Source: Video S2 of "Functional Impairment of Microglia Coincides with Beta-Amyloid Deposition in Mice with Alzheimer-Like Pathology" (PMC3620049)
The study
The authors examine how microglia, the brain's resident immune cells, behave in mouse models of Alzheimer's disease, using two-photon microscopy in living mice and in acute brain slices, plus tests of particle uptake.

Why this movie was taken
It films microglia in a living, anaesthetised 8 month old APPPS1-Cx3cr1+/gfp mouse, which carries human mutant APP and PS1 transgenes and has amyloid-beta plaques. A companion movie shows a Cx3cr1+/gfp control without these transgenes. Green is GFP in microglia; blue (cyan in the frames) is methoxy-XO4, a dye that labels amyloid-beta plaques. Imaging was through a small cranial window in the parietal bone with the dura intact. A focal laser lesion was made at 60 µm depth by steering the laser spot to the centre of the field (300 ms, 920 nm). Stacks covering 20 to 80 µm depth in 2 µm steps were taken every minute; the movie covers 54 min in 54 frames. Single panel, with no printed clock or scale bar.

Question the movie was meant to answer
What do microglia and their processes do over time after a focal laser lesion in a brain containing plaques?

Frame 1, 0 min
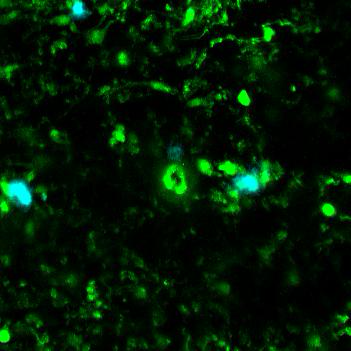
Microglia, the resident immune cells of the cortex, are seen here just after a focal laser injury in a brain that already carries amyloid plaques. GFP expressed from the Cx3cr1 locus fills their somata and processes, and methoxy-XO4 marks the plaques. In healthy cortex, microglia continually extend and retract fine processes. When cells are damaged, they release ATP, which is sensed largely through P2Y12 receptors, and neighbouring microglia send processes to enclose the injury within tens of minutes, while their somata mostly stay put. The experiment asks whether microglia living with amyloid still mount that response.

At this moment the lesion is a bright ring with a dark core and diffuse halo. This is probably autofluorescence from burned tissue rather than microglia, since processes would hardly have had time to assemble there. No processes clearly converge on it yet. Close by, several thick, bright microglial bodies crowd a dense plaque with few long branches visible, and others flank the plaque at the far side of the field; such clustering is typical of plaque-associated, reactive microglia. Cells farther from plaques show scattered somata and broken segments of processes, some elongated. The faint methoxy-XO4-channel patch beside the lesion could be a small plaque or lesion autofluorescence.

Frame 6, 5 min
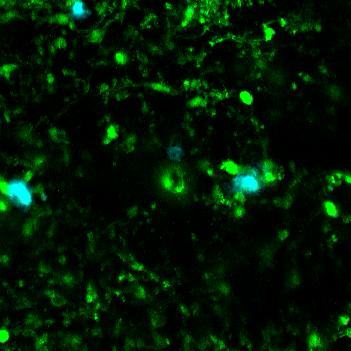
Five minutes after injury, the microglia have not yet closed in on the lesion: no GFP-filled processes form a front pointing at it, and the zone around it stays nearly empty. The ring has dimmed overall, unevenly from minute to minute, where arriving processes should have thickened and brightened it. That supports the earlier reading of laser-damaged, autofluorescent tissue.

The clearest change is in the bright microglial body between the lesion and the dense plaque. It elongates at about 1 min, then fades between 2 and 4 min to small remnants, while its plaque-side neighbour stays bright. It may have been damaged and leaked its cytosolic GFP, or it may have shifted out of the imaged depth; these frames cannot separate the two.

Elsewhere, somata hold their places and fine processes flicker and rearrange without shared direction, so surveillance probably continues. In healthy cortex, directed extension is often visible within minutes, so the response here may be slow or weak, but five minutes is too early to judge.

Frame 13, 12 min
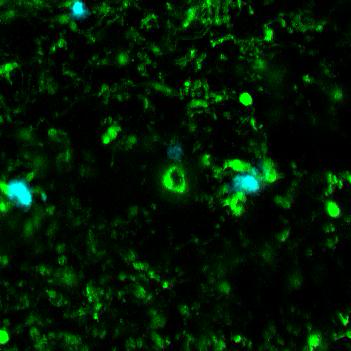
Twelve minutes after injury, the microglia still have not mounted a visible convergent response. No processes bridge the nearly empty tissue around the lesion, and the ring has not gained a surrounding shell. It dims at 6 and 8 min, then looks brighter and more complete from 10 min, but keeps its size; this probably reflects shifts in imaged depth, though a few local processes joining its rim cannot be excluded.

The microglial body between lesion and plaque reappears from 6 min, stays visible through 11 min and is smaller again at 12 min. That argues against my earlier suggestion that it had leaked its GFP; movement through the imaged depth, by cell or tissue, fits better.

Microglia at the dense plaque remain attached, with fuller profiles along its upper and lower edges by 12 min. They may be remodelling there, but a soma farther away dims meanwhile, so focus could contribute. ATP sensing or process motility may be impaired in these cells, but this movie alone cannot say which.

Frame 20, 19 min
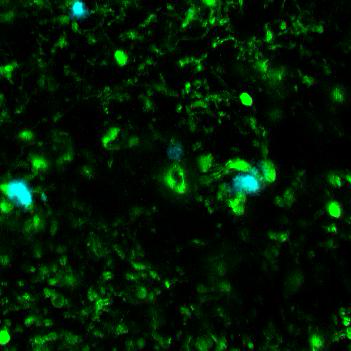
The first hint of a directed response now comes from microglia at the dense plaque beside the lesion. By 18 to 19 min, fine, roughly parallel GFP-filled strands run from the cell on the plaque's upper edge into the gap facing the injury, where there had been only scattered fragments. They stop short of the lesion rim. They could be processes extending up a gradient of ATP from damaged cells, which would mean that plaque contact has not abolished sensing or motility.

Depth is the main alternative: the body between lesion and plaque fades at 17 min and returns larger at 18 to 19 min, while somata far from the injury brighten over the same interval. The strands need to persist or advance before I call them recruitment.

On the lesion's other sides, microglia still send no visible processes into the empty tissue. The ring fluctuates without gaining a shell, so any response is late and one-sided.

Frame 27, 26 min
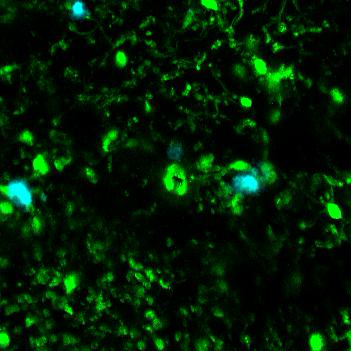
The plaque-associated microglia now probably do have processes directed at the lesion. The GFP-filled strands from the cell on the plaque's upper edge persist through most of the interval, fading at 21 min and returning at 22 min. By 25 to 26 min fine, broken strands span most of the gap and come close to the lesion rim. This meets the persistence test I set and modestly supports advance, as expected if the cells still sense ATP or another damage signal. The somata stay at the plaque, so any response is by process extension rather than migration.

The lesion ring looks thicker at 26 min, but it was also thick at 21 min and thin in between. At 26 min somata far from the injury also brighten abruptly, which points to a depth shift, so I cannot yet call this a microglial shell. Elsewhere around the lesion the tissue remains nearly empty, and recruitment stays sparse and one-sided.

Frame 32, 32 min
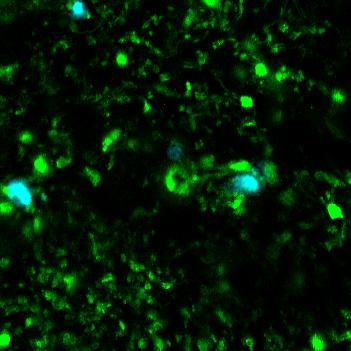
The microglial cell on the plaque's upper edge now probably makes contact with the lesion. Its strands join a bright GFP-filled knot just outside the plaque-facing rim, so a nearly continuous bundle spans the gap from 27 min, and by 31 to 32 min the knot is about four times as bright as the same spot was at 20 to 22 min. Over those last minutes, microglia farther up the tissue and the body between lesion and plaque dim, while the tissue on the lesion's opposite side does not change, so neither a general brightening nor a simple depth shift explains the knot. The soma stays on the plaque but tapers into the bundle, as if one side of the cell were extending toward a damage signal, probably ATP, with process tips gathering where they arrive.

On the opposite side, a small microglial body or thick process that had come into view lengthens a little toward the lesion, but it remains far from the rim. There is still no enclosing shell. Sensing and motility appear preserved in at least one plaque-associated cell while the collective response remains weak.

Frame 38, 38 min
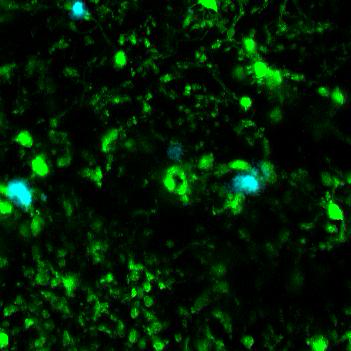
Microglial material is now probably gathering on the lesion's plaque-facing side, although the bridge that supplied it thins. A second GFP-filled lobe emerges at the lower plaque-facing rim from about 33 min and roughly triples in brightness by 38 min. At 34 to 36 min, broken fragments lie between this lobe and the microglia on the plaque's lower edge, so a second plaque-associated cell may be contributing. The bundle from the upper-edge cell reaches the rim at 32 to 34 min, then fades to a stub beside the soma, while the knot at the rim persists. The processes may have thinned, or their middle stretch may have left the imaged depth.

Distant microglia dim at 33 to 35 min and brighten sharply from 36 min, which points to a depth shift. Yet the lobe builds through both phases, and the far rim shows no matching gain, so local accumulation is the better reading.

The lesion keeps its dark core and lacks a closed shell. On the opposite side, the small GFP-filled body enlarges and edges toward the lesion but stays well short. Plaque-associated somata stay in place.

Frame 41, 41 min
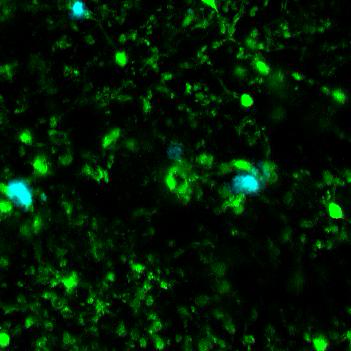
The microglial cell on the plaque's upper edge probably still holds thin processes toward the lesion. Its stub persists, and faint strands reappear across the gap by 40 min, then break into dots at 41 min. Such quick changes suit thin processes drifting in and out of the imaged depth, as the distant paired somata also do, shrinking at 39 min, returning at 40 min and one fading at 41 min.

The GFP-filled knot and lower lobe on the plaque-facing rim remain, and a hazy signal now adds to its upper side, while the opposite rim gains almost nothing. Process tips gathered on the side nearest the plaque would give this pattern, although blur may add to the haze.

On the opposite side, the small microglial body or thick process has extended into the dark tissue below the elongated cell. Its leading edge is now nearly half a lesion diameter closer than at 26 min, but still about two diameters from the rim. This may be a directed but incomplete response, so recruitment is strongly lopsided rather than confined to one cell.

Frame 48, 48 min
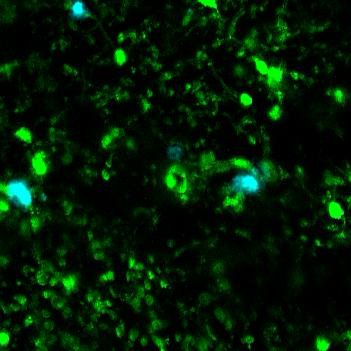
The plaque-associated microglia now hold an arm toward the lesion steadily. From 42 min the cell on the plaque's upper edge sends a fairly continuous GFP-filled band past the body lying between plaque and lesion, and at 43 to 46 min it continues as a fine strand to the plaque-facing rim. By 48 min the band is thick and smooth near the cell and faint close to the rim. Persistence over several minutes makes a maintained process likely.

The upper haze around the lesion thins by 48 min, but the knot and the lower lobe on the plaque-facing rim stay well above their early brightness, so tips probably remain gathered there.

On the opposite side, the small microglial body breaks up from 42 min. Its leading piece lies under the elongated cell, shrinks and advances no farther, so that approach stalls.

Farther up the tissue, a second soma, a downward process and a body below it brighten stepwise from 43 to 48 min. The same structures appeared at 36 to 37 min, so cells re-entering the imaged depth explain this better than migration.

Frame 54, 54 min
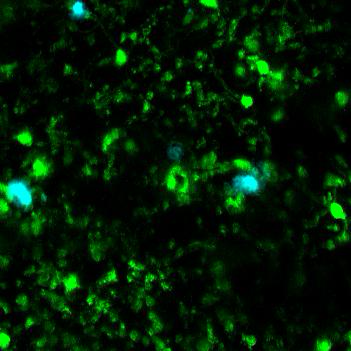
The microglial cell on the plaque's upper edge now shows its clearest link with the injury: at 50 to 51 min a slender, nearly continuous GFP-filled process runs from its soma to the plaque-facing rim. By 52 min it is less distinct, and by 54 min it is a row of dots still spanning the gap. Distant paired somata also brighten at 53 min and dim at 54 min, so the fading could be a depth shift as easily as retraction.

The knot and lower lobe on the plaque-facing rim persist, but the rest of the rim gains almost nothing, the dark core stays open, and the fragments on the opposite side remain distant. In the companion Cx3cr1+/gfp control, processes advance on the lesion by about 10 min and pack into a solid ball over it by about 25 min. Plaque-associated cells here therefore probably still sense damage and extend toward it, but late and too sparsely to seal it. In other work, mice without P2Y12 also converge slowly, reaching control levels only by about an hour (PMC7769883), so weakened P2Y12 sensing could explain the delay. Poor motility or commitment to plaques could too; this movie cannot separate them.

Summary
Microglia normally patrol cortex with motile processes and, sensing ATP from damaged cells largely through P2Y12, enclose a focal injury within tens of minutes. Here that response was late, weak and one-sided. At 0 min the lesion was a ring with a dark core, probably autofluorescent tissue, and bright microglia crowded the methoxy-XO4-labelled plaque beside it. Through 12 min no processes converged. From 18 to 19 min the microglial cell on the plaque's upper edge appeared to send strands toward the injury. They spanned most of the gap by 25 to 26 min and fed a GFP-filled knot at the plaque-facing rim, which brightened about fourfold by 31 to 32 min and then persisted. A second lobe built up on the lower plaque-facing rim from 33 to 38 min and also persisted. The link thinned at 38 to 41 min, was nearly continuous from 42 min, was clearest at 50 to 51 min and was dotted at 54 min. On the opposite side, a small microglial body or thick process advanced toward the lesion until about 43 min, then broke up well short of it. The plaque-associated somata stayed in place, and no enclosing shell formed.

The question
Microglia in this plaque-bearing cortex largely fail to enclose the lesion over 54 min: the core stays open, and lasting gain is confined mainly to the plaque-facing side. In the companion Cx3cr1+/gfp control, processes advance from about 10 min and form a solid ball over the lesion by about 25 min. The contrast supports an impaired collective response, but not its cause. The injuries are not matched: the lesion here starts with a several-fold larger bright area than the control's, and one animal per movie cannot establish a deficit. Other work also found attenuated lesion responses in amyloid-bearing mice, and slower process movement in plaque-associated microglia (PMC7189379).

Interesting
1. The clearest responders touch a plaque, while the approach from the opposite side stalls about two lesion diameters from the rim. Plaque contact may not abolish damage sensing, or these cells may simply be closer to the ATP source. Confidence is low to moderate. Place lesions at matched distances from plaque-associated and plaque-distant cells, and puff ATP with P2Y12 blocked.

2. The first strands appear only at about 18 min. In mice lacking P2Y12, early convergence is reduced but reaches control levels by about an hour (PMC7769883), so these cells may be relying on a slower, P2Y12-independent signal. Slow motility or weaker ATP release would look similar. Confidence is low. Measure P2Y12 on the responding cells and compare the onset after a calibrated ATP puff.

3. Two somata near the plaque far from the lesion become clear after about 20 min, which could suggest migration toward amyloid. Their brightening closely follows that of somata elsewhere in the field, so slow depth drift is the better explanation. The plaque image scarcely changes even when the microglia shift slightly, so it may be a single overlaid image and cannot serve as a depth reference. Confidence in migration is very low. Re-image the plaques every minute and track somata in three dimensions for hours, with and without a lesion.

